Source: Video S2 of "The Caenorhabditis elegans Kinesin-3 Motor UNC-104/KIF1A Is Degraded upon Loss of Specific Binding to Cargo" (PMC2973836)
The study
UNC-104 carries pre-synaptic vesicles along axons from the cell body towards synapses, recognising the vesicle lipid PI(4,5)P2 through its PH domain. The authors compare worms with different changes in this domain and ask how cargo binding relates to vesicle transport and to the fate of the motor.

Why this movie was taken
It is one of three movies of vesicle movement in different genotypes (the others: wild type and a suppressor strain). Here the worm is unc-104(e1265), whose motor has one amino-acid change in the PH domain (D1497N). GFP fused to RAB-3, a synaptic vesicle marker, is expressed in mechanosensory neurons; bright spots on the axon are GFP::RAB-3 particles. Anterior mechanosensory neuron of a young adult immobilised with levamisole; single greyscale panel, spinning disk confocal, 100x objective, acquired at 6-7 frames per second. The file contains many repeated frames. No clock, scale bar or genotype label is visible, and which end faces the cell body is not stated.

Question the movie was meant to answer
Do GFP::RAB-3 particles move along the axon in this genotype and, if so, how many, in which directions and how fast?

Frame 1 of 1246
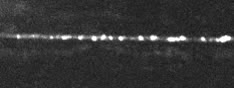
A touch receptor neuron runs its axon across the field, and GFP::RAB-3 marks the synaptic vesicle precursors inside it. In worm axons generally, microtubules point their plus ends away from the cell body. UNC-104 walks precursors outward along them, gripping the membrane partly through its PH domain, which binds PI(4,5)P2, while dynein brings cargo back. In e1265, D1497N alters that PH domain and probably weakens the grip, so fewer motors may engage each vesicle. The movie tests whether such vesicles still travel, and how often, which way and how fast.

At this moment the axon is far from empty: a dozen or more RAB-3 accumulations are strung unevenly along it, some compact, others fused into elongated clusters too bright to count their vesicles. Some cargo has therefore entered this stretch, by residual UNC-104 activity or perhaps another route. Fainter signal between the clusters could be small vesicles below resolution or RAB-3 free in the cytosol. The large clusters may be stalled precursors, and the small spots are candidates for moving ones, but a single frame cannot separate paused from travelling cargo. Since the cell body's side is unknown, any movement cannot yet be called anterograde or retrograde.

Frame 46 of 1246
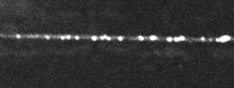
Most RAB-3 cargo in this axon is stalled, and the movement of bright particles is short creeping rather than sustained motor-driven runs. The largest accumulations and several compact spots hold their places, so whole-worm drift cannot explain the shifts elsewhere. Toward the sparser end, two small particles edge in the same direction, away from the largest cluster, by only about their own width. One moves mainly early and then slows, while the other sets off later, arguing against a simple shared slide of the axon.

The elongated accumulation between these two gradually resolves into two spots, and another farther along resolves early into separate units, so some apparent clusters are crowded but distinct particles; slight refocusing could contribute.

A much dimmer particle beyond the outer creeper probably moves faster and the opposite way, crossing about two bright-spot widths in the first fifteen frames before it is lost. Small motor-driven vesicles may thus be undercounted. The bright creeping could reflect few or intermittently engaged UNC-104 motors, opposing dynein, or tethered diffusion. The frames cannot distinguish these, and repeated frames make speeds unreliable.

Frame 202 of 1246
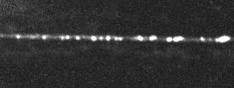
Most RAB-3 cargo in this axon still makes only short, interrupted shifts, but one dim particle probably travels steadily past it. From about frame 95 it moves away from the largest cluster, starting near the sparse-side pair. It passes the outer creeping particle near frame 140 without stopping and by frame 202 has covered about six bright-spot widths. Steady progress in one direction favours motor transport over diffusion, so parked cargo need not block the axon.

The outer creeper edges less than its own width the same way early on, then holds. The other creeper has stopped, and the largest cluster barely shifts. A brief step followed by a pause would suit a vesicle with few engaged UNC-104 motors, but release from a tether could look similar.

Midway along the axon, a compact spot lengthens early, briefly rounds up again, then resolves into two dimmer spots. Its three-lobed neighbour stays stable until late, when it becomes two rounded spots, while another pair closer to the largest cluster blends together. These clusters probably contain separate units that shuffle locally. Because several change together late, a small focus shift may contribute, so true fusion or splitting is not established.

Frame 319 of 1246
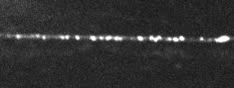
Some RAB-3 cargo in this axon travels in both directions, and one bright particle now makes a sustained trip between clusters. The compact spot beside the elongated cluster splits: one unit stays put while the other heads away from the largest accumulation, covering about three of its own widths. Meanwhile the neighbouring cluster releases a unit the opposite way, which slows after a shorter move. The two meet, line up side by side across the axon, then separate with their order reversed. Each keeps its lateral side, so they most likely pass on different tracks rather than collide and rebound.

At the sparse end, the dim particle probably continues its run away from the largest cluster. It reaches the outermost bright spot near frame 265 and goes beyond it without a visible stop, adding about six bright-spot widths, while that spot holds its place.

Steady, opposed movement makes diffusion or a shared slide unlikely and suggests motors of both polarities, probably residual UNC-104 and dynein, though neither direction can be assigned. The elongated cluster also resolves into two units late on. Most other cargo stays parked, so mobility remains limited to a minority of the visible particles.

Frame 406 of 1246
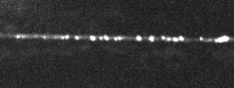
The axon again moves a few RAB-3 particles in opposite directions while most cargo stays parked. In the three-lobed cluster, the middle unit closes on the lobe farther from the largest accumulation, and the two soon form one bright spot. Its slanted outline suggests vesicles lying side by side, though fusion is possible. The third lobe waits, then separates and creeps steadily about its own width toward the neighbouring group on the largest cluster's side.

Dim cargo moves the other way in two places. On the sparse side of the three-lobed cluster, beyond its compact neighbour, a faint particle drifts away from the largest cluster, mostly in the second half, before blurring near the next pair. Nearer the sparse end, a second faint particle sets off near frame 345 and steadily covers about four bright-spot widths, approaching the outermost bright spot. Small vesicles carrying little RAB-3 therefore seem to move and would be easily undercounted.

Opposed movements cannot come from a shared slide. They suit weak or intermittent UNC-104 and dynein activity, although the bright third lobe's slow, short move could also be tethered. Bright spots at the sparse end dim without clear travel, so bleaching or focus may contribute.

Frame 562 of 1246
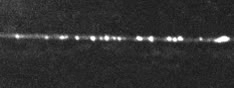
Two RAB-3 particles end short trips beside parked cargo, one at each end of the visible axon. The third lobe that had been creeping toward the group on the largest cluster's side reaches that group's nearest member early in the interval. The pair is first broad and slanted, then a single rounded, brighter spot that stays put. At the sparse end, the dim particle reaches the outermost bright spot near frame 420. It does not emerge beyond it, and that spot becomes about a third brighter and stays so. The vesicles have probably overlapped in both places, though fusion is possible. Capture beside stalled cargo, or loss of motor engagement, could end such runs.

Motion elsewhere is briefer. Near the sparse end, a long-stationary particle steps nearly its own width toward the largest cluster only at the end, and one compact mid-axon spot lengthens in the same direction. Their immobile neighbours argue against axon drift, and pauses broken by steps would suit intermittent motor engagement, although tether release remains possible. The nearby close pair repeatedly blends and separates, with little net travel.

That sparse-end particle also regains brightness before stepping, so its earlier dimming was more likely focus than bleaching.

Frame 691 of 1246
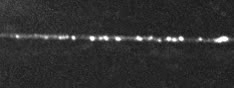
RAB-3 cargo still leaves parked spots in both directions. At the sparse end, a dim particle separates early from the outermost bright spot and moves steadily away from the largest cluster, crossing about four bright-spot widths before leaving view. The spot it leaves loses about the third of its brightness that it gained when a dim particle arrived earlier. The same vesicle has probably paused there and restarted, although an exchange with the parked one is possible. Progress in one direction favours motor transport over diffusion.

Late on, the compact spot flanking the three-unit group sheds a unit toward the largest cluster. What remains dims while a separate spot appears about two widths away, so at least two vesicles had probably overlapped there, and stalled cargo can restart.

Motion elsewhere is slower. A bright particle on the largest-cluster side of the sparse-side pair starts creeping and moves about its own width away from the largest cluster, more than parked cargo drifts. Nearer the sparse end, another backs up about half its width near frame 600 but returns within some twenty frames, as brief motor engagement or a tether would allow. The close mid-axon pair gradually becomes one bright spot by overlap or fusion, while most other cargo stays parked.

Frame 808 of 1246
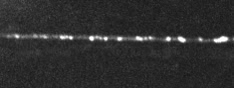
One restarted RAB-3 unit sustains its run toward the largest cluster, passing parked cargo. Shed from the compact flanking spot, it reaches the first member of the three-unit group, which brightens and then returns to its former level as the middle member brightens in turn. From about frame 755 the middle position empties too, the signal joins the third member, and finally a bright unit bulges out on its far side. First and third members stay put. This order of brightening indicates that the newcomer passes the first member and that the middle unit moves off with it. The steady advance favours a motor over diffusion, so contact with stalled cargo need not end a run and may even accompany a restart.

Opposite movement continues. Near the sparse end, a bright particle creeps nearly its own width away from the largest cluster. A mid-axon unit leaves a compact spot and edges between one and two widths the same way. A faint unit separates late from the compact flanking spot in that direction. Both directions of movement thus remain active, although which is UNC-104-driven is still unknown. Most cargo is still parked.

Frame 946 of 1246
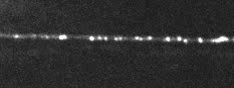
One RAB-3 unit continues the run toward the largest cluster, while the neighbours it leaves stay parked. The bulge beyond the third member of the three-unit group held two overlapping units rather than one: it separates, then one unit stops beside the third member while the other advances about three of its own widths in one direction. The stopped unit is about as bright as the middle member that had vacated its place, so the middle unit probably moved a short way and stalled while the newcomer ran on. The runner slows, reaches the next parked particle near frame 940, and they merge into one brighter, slanted spot. It has now travelled about twelve widths from where it restarted, which favours motor transport. The differing fates suggest that motor engagement or anchoring varies between vesicles within a cluster.

Opposite movement persists. Toward the sparse end, the slowly creeping bright unit speeds up near frame 905, covers about two widths away from the largest cluster in under forty frames, and passes through the parked pair to end at its outer side. Late on, a compact mid-axon spot resolves into two dimmer ones, suggesting that such brightening can be overlap rather than fusion. Most other cargo holds its place, so runs remain few, commonly ending at parked cargo.

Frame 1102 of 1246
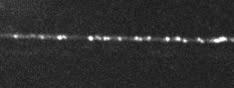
One RAB-3 unit restarts from the pair that had just resolved mid-axon and runs away from the largest cluster. Early in the interval the pair drops to a single spot while its next neighbour on the sparse side broadens and brightens, so the unit crossed about two of its widths there in some twenty-five frames. The joined spot rounds up, then slowly lengthens into two dimmer units, indicating overlap rather than fusion. A quick run followed by slow local shuffling suggests brief motor engagement, then tethering or weak engagement beside parked cargo.

The slanted spot beside the largest cluster, where the earlier run ended, also gradually resolves into two units, making fusion there unlikely. At the sparse end a particle waits, steps about its own width away from the largest cluster midway, then holds. Another mid-axon spot repeatedly stretches and rounds without net travel, consistent with confined units or focus changes. Most other cargo stays parked, so movement in this interval is limited to a few short shifts, with direction relative to the cell body still unknown.

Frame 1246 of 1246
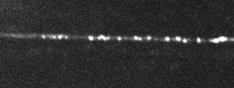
RAB-3 cargo ends the movie still shuffling locally, with motion in both directions and most particles parked. Near the sparse end, the bright spot of the close pair dims midway as a smaller unit appears on its outer side. This unit edges about its own width away from the largest cluster, brightens, then stays near its new place, probably a stalled vesicle restarting briefly. The outermost bright spot holds its place and brightness, then disappears within about ten frames near frame 1135. It leaves no moving trace and no neighbour brightens, so a run is unlikely; loss from focus or dispersal of its RAB-3 are possible.

Mid-axon, the dim unit beside the compact spot creeps toward the next pair and the group packs together, while its immobile neighbours exclude a shared slide. The slanted pair nearest the largest cluster blends into one compact spot again, supporting side-by-side vesicles over fusion.

Overall, this e1265 axon moves only a minority of its cargo, mostly over short distances with a few longer runs, consistent with weak UNC-104 engagement. Without a known polarity or reliable timing, this movie alone cannot measure the deficit.

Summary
In worm axons, UNC-104 carries vesicle precursors outward along microtubules and dynein returns them; D1497N reduces the motor's PI(4,5)P2 binding and probably its grip on vesicles (PMC9005198). Other work found almost no GFP::RAB-3 in e1265 neurites (PMC4199485), yet at frame 1 this axon holds a dozen or more accumulations. Times are frame numbers because frames repeat. Most cargo stays parked to frame 1246.

Bright cargo mainly creeps until frame 202, while a dim particle probably runs past two parked spots and out of the sparse end (95–355). By 319 two bright units leave neighbouring clusters, pass and exchange order; one reaches the next group by about 440. A second dim particle reaches the outermost spot near 420, and a dim particle leaves it near 565. From about 672 to 940 one restarted unit advances about twelve widths toward the largest cluster, passing three parked positions, and the middle unit moves a short way with it. A sparse-side unit crosses the parked pair (905–943), and another makes a quick run away from the largest cluster (942–968).

Parked spots share a slow drift of about one width or less toward the sparse end, so small creeps that way are weak evidence.

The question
The movie answers partly. Particles do move in this genotype, in both directions. I count about nine clearer runs, roughly six away from the largest cluster and three toward it. Most cover two to five particle widths; three cover more, up to about fourteen. They are a minority beside parked cargo. Their pace ranges from about three to ten widths per hundred file frames, but true speed needs a scale and reliable timing.

The count is a minimum, since dim vesicles are easily missed and overlaps confuse identities. Anterograde and retrograde cannot be assigned. The wild-type movie, of the same file length, shows at least ten runs longer than five widths, in both directions, one crossing nearly the whole field. Movement thus looks reduced here, but this compares one axon of each genotype.

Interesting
1. Moving vesicles pass others: opposed units keep separate lateral sides (202–319), a dim particle passes two parked spots (95–355), and a bright one passes three (672–830). The axon may offer parallel microtubule tracks, so parked cargo need not block traffic. Fairly sure; identities could swap during overlap. Two-colour photoactivated RAB-3 with labelled microtubules would test this.

2. Runs often end beside parked cargo, and parked units sometimes restart (406–562, 672–946). These places could be capture sites, crowded stretches or microtubule ends, where most pauses of these precursors occur in worm motor neurons (PMC7873188). The endings are clear, but the cause is a guess. Stop positions compared with randomised ones, with microtubule-end and active-zone markers, would test it.

3. The outermost spot brightens by a third when a dim particle arrives near 420 and loses that again when one leaves near 565. One vesicle probably paused beside parked cargo for about 145 frames, then continued the same way; exchange of vesicles is possible. Low to moderate confidence, from one event. Photoactivating single vesicles would show whether travellers resume or swap.

